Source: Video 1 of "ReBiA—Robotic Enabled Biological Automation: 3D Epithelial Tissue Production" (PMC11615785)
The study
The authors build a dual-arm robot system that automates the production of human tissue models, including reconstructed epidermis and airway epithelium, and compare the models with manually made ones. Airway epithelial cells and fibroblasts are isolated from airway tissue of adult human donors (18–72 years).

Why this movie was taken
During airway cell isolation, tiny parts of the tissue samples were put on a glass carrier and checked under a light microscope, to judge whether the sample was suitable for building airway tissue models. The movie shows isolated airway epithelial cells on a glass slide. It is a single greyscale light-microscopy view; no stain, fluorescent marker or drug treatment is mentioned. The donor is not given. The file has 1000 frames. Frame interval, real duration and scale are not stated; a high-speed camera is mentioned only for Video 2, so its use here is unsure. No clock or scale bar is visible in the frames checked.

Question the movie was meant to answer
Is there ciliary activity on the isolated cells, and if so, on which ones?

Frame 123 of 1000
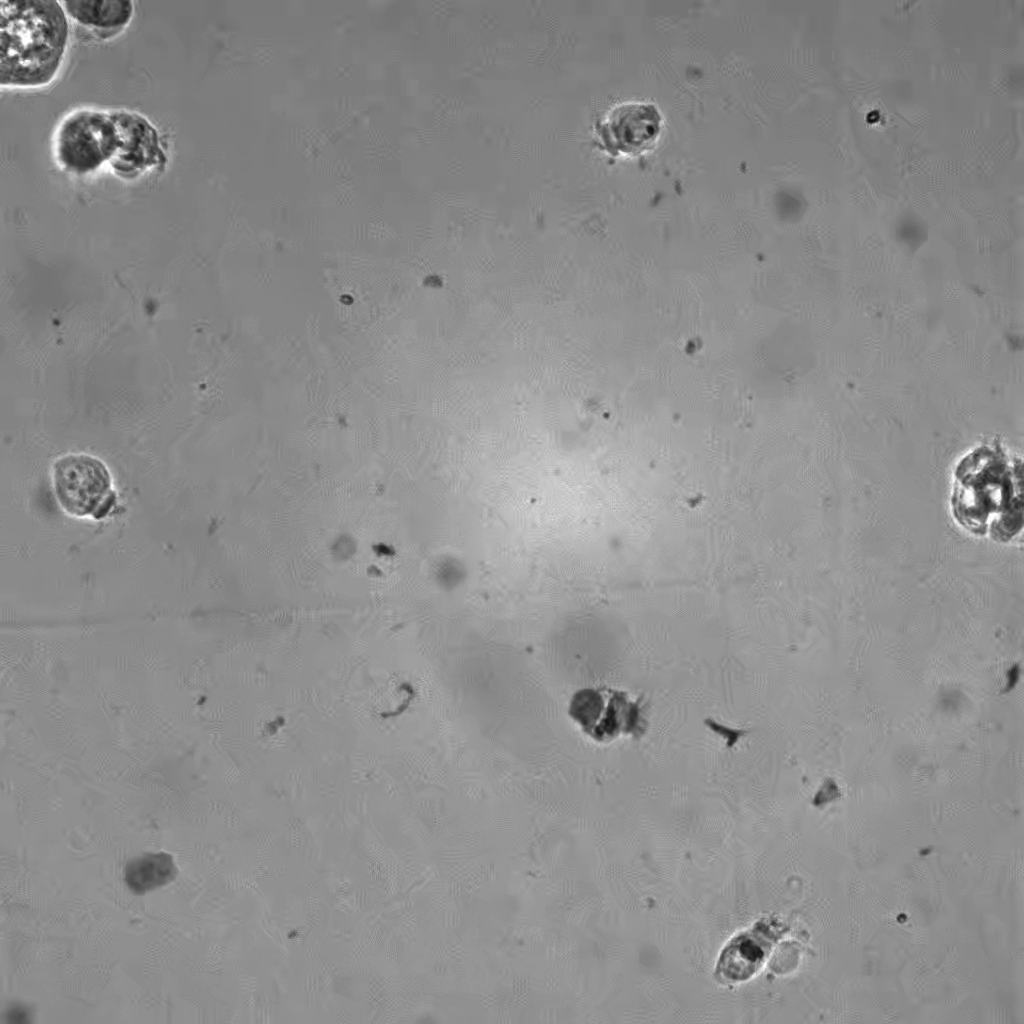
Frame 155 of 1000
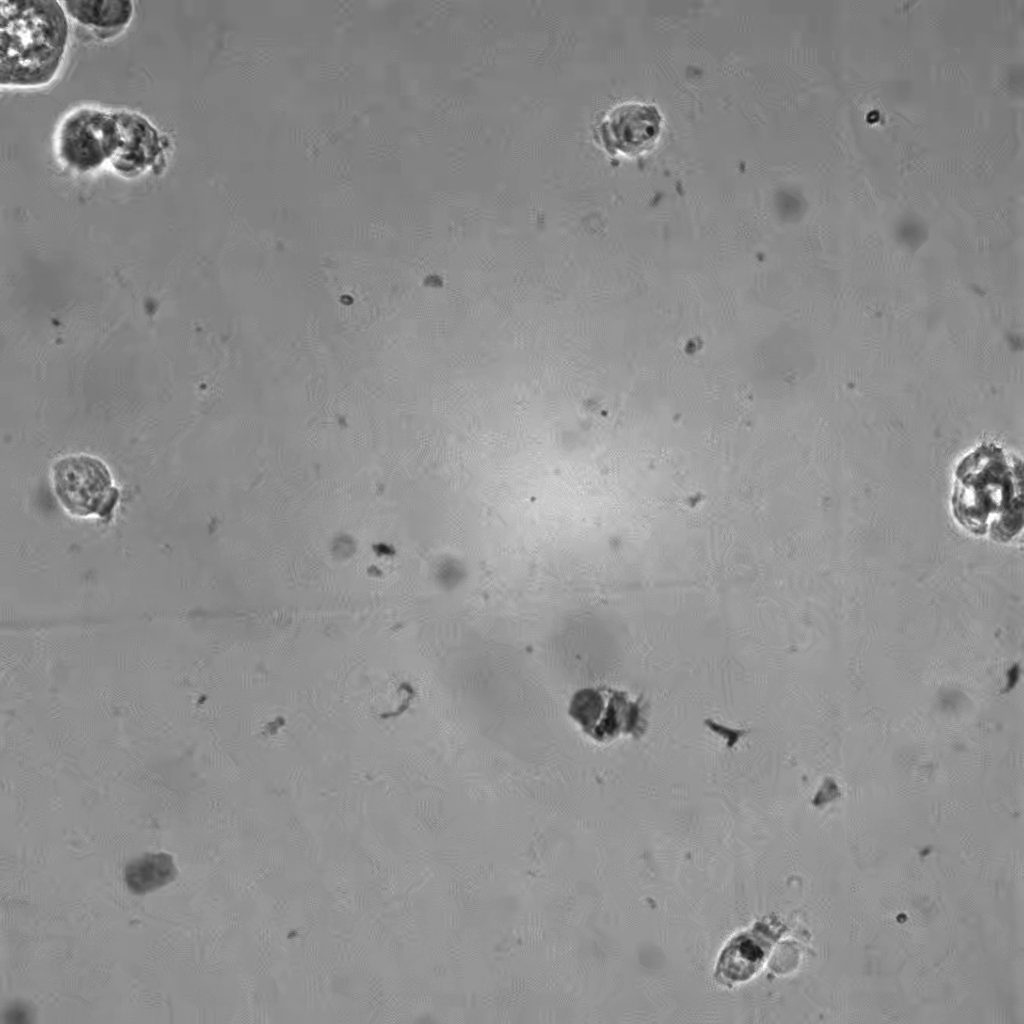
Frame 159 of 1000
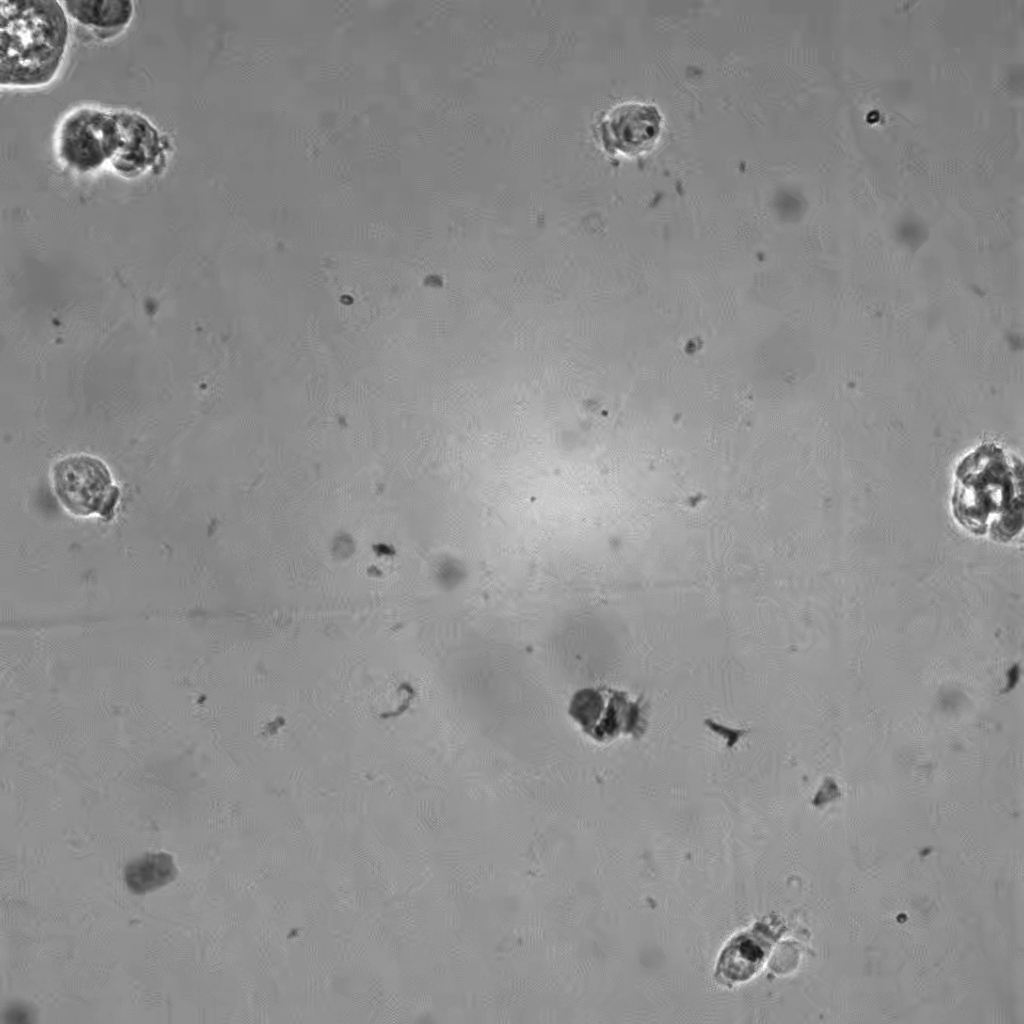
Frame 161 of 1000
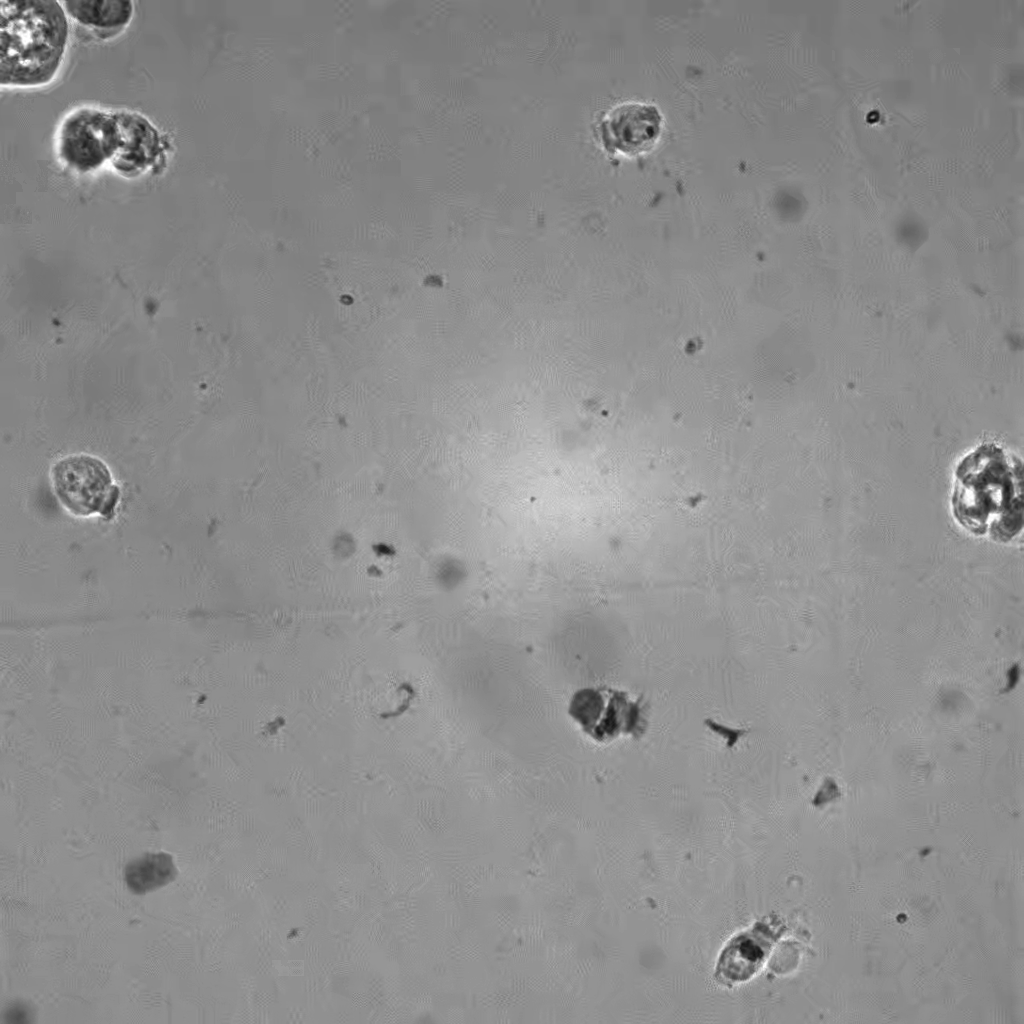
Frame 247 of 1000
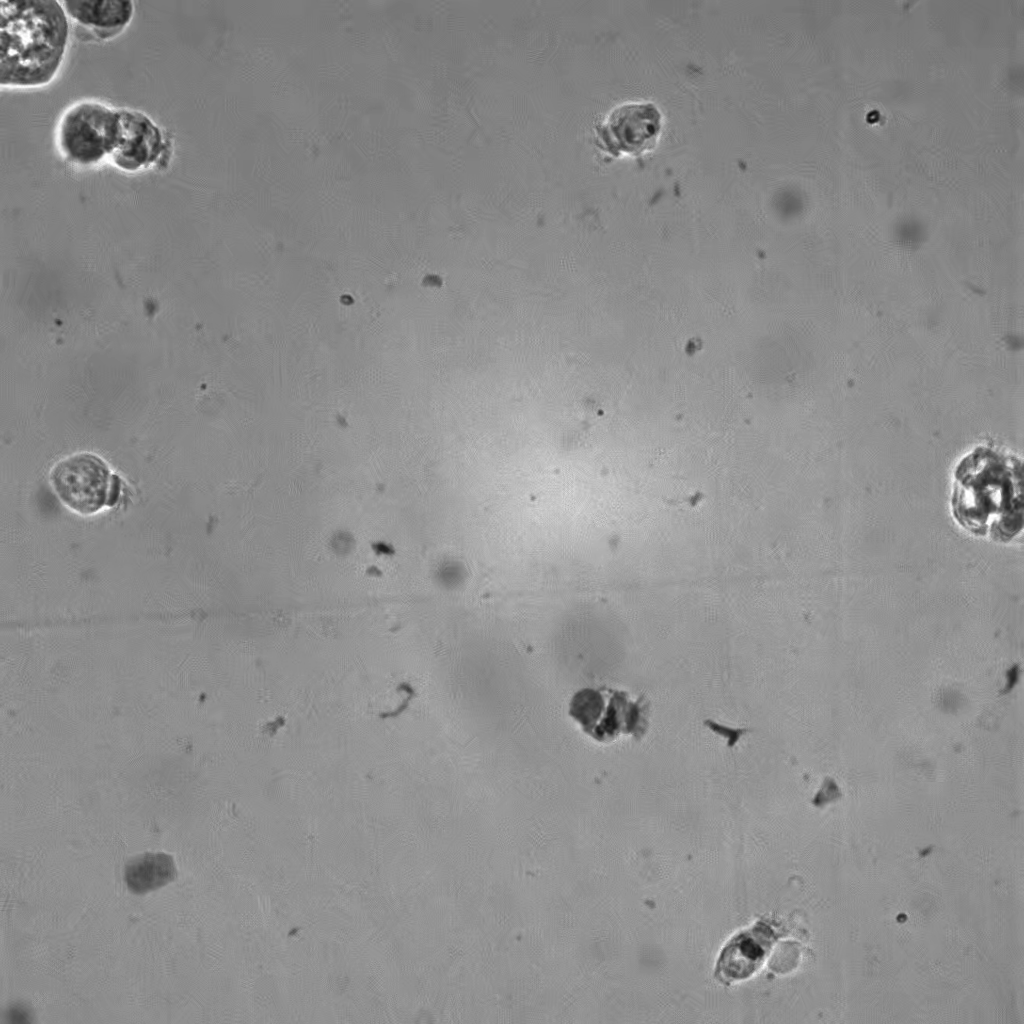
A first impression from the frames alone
The oval cell's compact brush leans repeatedly to the trailing side of its slow turn. Seen: the ciliated pole turns one way through well over a quarter-turn. When the tuft gathers into a compact brush (clearest near 29, 172, 257, 561-571 and 789), it leans to the same side relative to the cell axis, opposite to the turn. Established: an effective stroke pushes fluid one way and the body recoils the other way. Inference: the tuft has kept a shared beat polarity after losing tissue contacts, and the brush marks the end of the effective stroke. That would make one loose cell a readout of planar basal-body alignment. The earlier notes left power and recovery stroke unresolved; this asymmetry could settle it. The sampled frames are few, so the bias needs a full count.

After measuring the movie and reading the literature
One loose ciliated cell turns beat by beat
One loose human airway cell swings forward and usually partly back with each sweep of its cilia and ended all 12 complete beats turned further the same way, but a second loose cell did not show the same timing between cilia and body.

First, what went against the reading. If lean and turn were a general readout of beat polarity, a second loose cell should show the same timing. It does not. That cell rocks at its tuft's own 120-frame period, but its lean follows the reverse of body velocity and hardly relates to angle (r 0.04–0.16). The in-phase rule holds in 1 of 2 cells. What follows concerns one cell.

A free cell with one tuft of cilia should swing opposite to each effective stroke, fall partly back in recovery, and gain a little per beat. The oval cell behaves this way. It turned counter-clockwise by about 130–150°, depending on the tracking method, in steps of 74 frames, close to the tuft's 77. Early beats go forward 15–18° and back 7–10°. Net advance is positive in 12 of 12 complete beats. Masking the ciliated pole gives the same rocking, and 3 of 3 still cells stay still. Fourteen particles around it moved on average 1.1° about its centre, at most 5°, so a wide swirl is not turning it.

The first reader's lean is real at every named frame, and all 13 lean peaks trail. The broader claim is weaker: 54% of all frames trail, and 66% of the most compact ones. The tuft is often tightest while returning upright. The trailing brush is one phase of the beat, not a fixed posture.

In this cell, lean peaks when angle peaks (r about 0.7). Passive lag would make lean rise with velocity; it does not in either cell. The tuft takes a median 24 frames to the trailing side and 50 back, faster in 8 of 12 beats. In mouse tracheal cilia the effective stroke is the faster one. I therefore infer that the trailing sweep is the effective stroke, at about 65%. Frames 501–769 do not support it, because locking there is nearly lost. The second cell warns that a tuft centroid can have another phase, perhaps from viewing angle or a tuft wave; this was not tested.

Not shown: that polarity was kept after tissue contact was lost, or that the turn measures basal-body alignment. No tissue axis, basal-foot stain, beads or frame rate exist here.

The source paper uses the movie only as a viability check. Beat-by-beat body rotation is already described for swimming cells, and aligned beating within a cell is established. What is left is a measured human single-cell example. The near-constant turning rate while rocking fell is one event that rolling could mimic.

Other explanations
1. Outside flow turns the cell (about 6%). For: particles near it drift mostly upward. Against: 14 particles moved on average only 1.1° around it (at most 5°) while it turned 130–150°; the steps have the tuft's period. They lie 98 px or more away, so flow right at the cell is not measured.
2. Cilia lag passively as the body turns (about 3%). Predicts lean rising with velocity; observed r is −0.12 to −0.22 in the oval cell and about −0.64 in the second. Both have the wrong sign.
3. Tips catch briefly on glass or debris (about 7%). Would also give in-phase lean; a lasting anchor cannot allow 130–150°, a catch during each stroke is not excluded.
4. Other beat geometry: a wave along the tuft or out-of-plane strokes shifts the dark centroid, so its phase does not name the effective stroke (about 5%, and the main threat to stroke polarity). Supported by the second cell.
5. Tracking or compression artefact (about 1%). Masked-pole tracking gives the same rocking (r 0.99) and 3 still cells stay still.

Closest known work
NEAREST: PMC8531007 (opened, passages). States that at low Reynolds number each ciliary or flagellar beat causes a discrete translation followed by a rotation of the cell body, giving helical swimming in Tetrahymena. Same: beat-by-beat body turning. Differs: swimming protist covered in cilia. Left as new: one loose human airway cell with a single tuft, forward and back parts measured per beat.
PMC6197291 (opened, passages): single demembranated mouse tracheal cilia, fast effective and slow recovery stroke, modelled maximal drag 0.57 against 0.41 pN. Same: partial cancellation each beat. Differs: cilium fixed to glass.
PMC9680496 (opened, passages): beat directions are aligned within each multiciliated cell. Same: shared polarity. Differs: in tissue.
PMC10933483 (opened, passages): unidirectional basal-body orientation in mouse tracheal multiciliated cells, by direct markers.
PMC7468155 (opened, passages): detached-cell video loses in situ directional information, so tissue polarity cannot be recovered here.
PMC4518617 (opened): cilium-tip and bead tracking on brushed nasal cells; recoil not described in this abstract.
My searches returned no paper plotting beat-locked turning of a loose airway cell; they match titles and abstracts only.

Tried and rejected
A first crop missed the cell. The apical-band long-axis angle failed because segmentation broke; replaced by the apex angle. Filter limits in checks were wider than intended or mis-set, so phase values come from a check. Block spectra of other cells were dominated by slow drift and not used. Whole-movie particle matching could jump to wrong matches; short-step tracks are used. Rejected: compactness alone predicts trailing lean; the in-phase rule is shared by a second cell. The second cell's beat-by-beat net turn was small, −0.5 to +4.4° between detected peaks, with one peak probably missed, so no per-beat count is claimed for it. The other moving cells (upper-left pair, bottom cell) were viewed but not tracked.

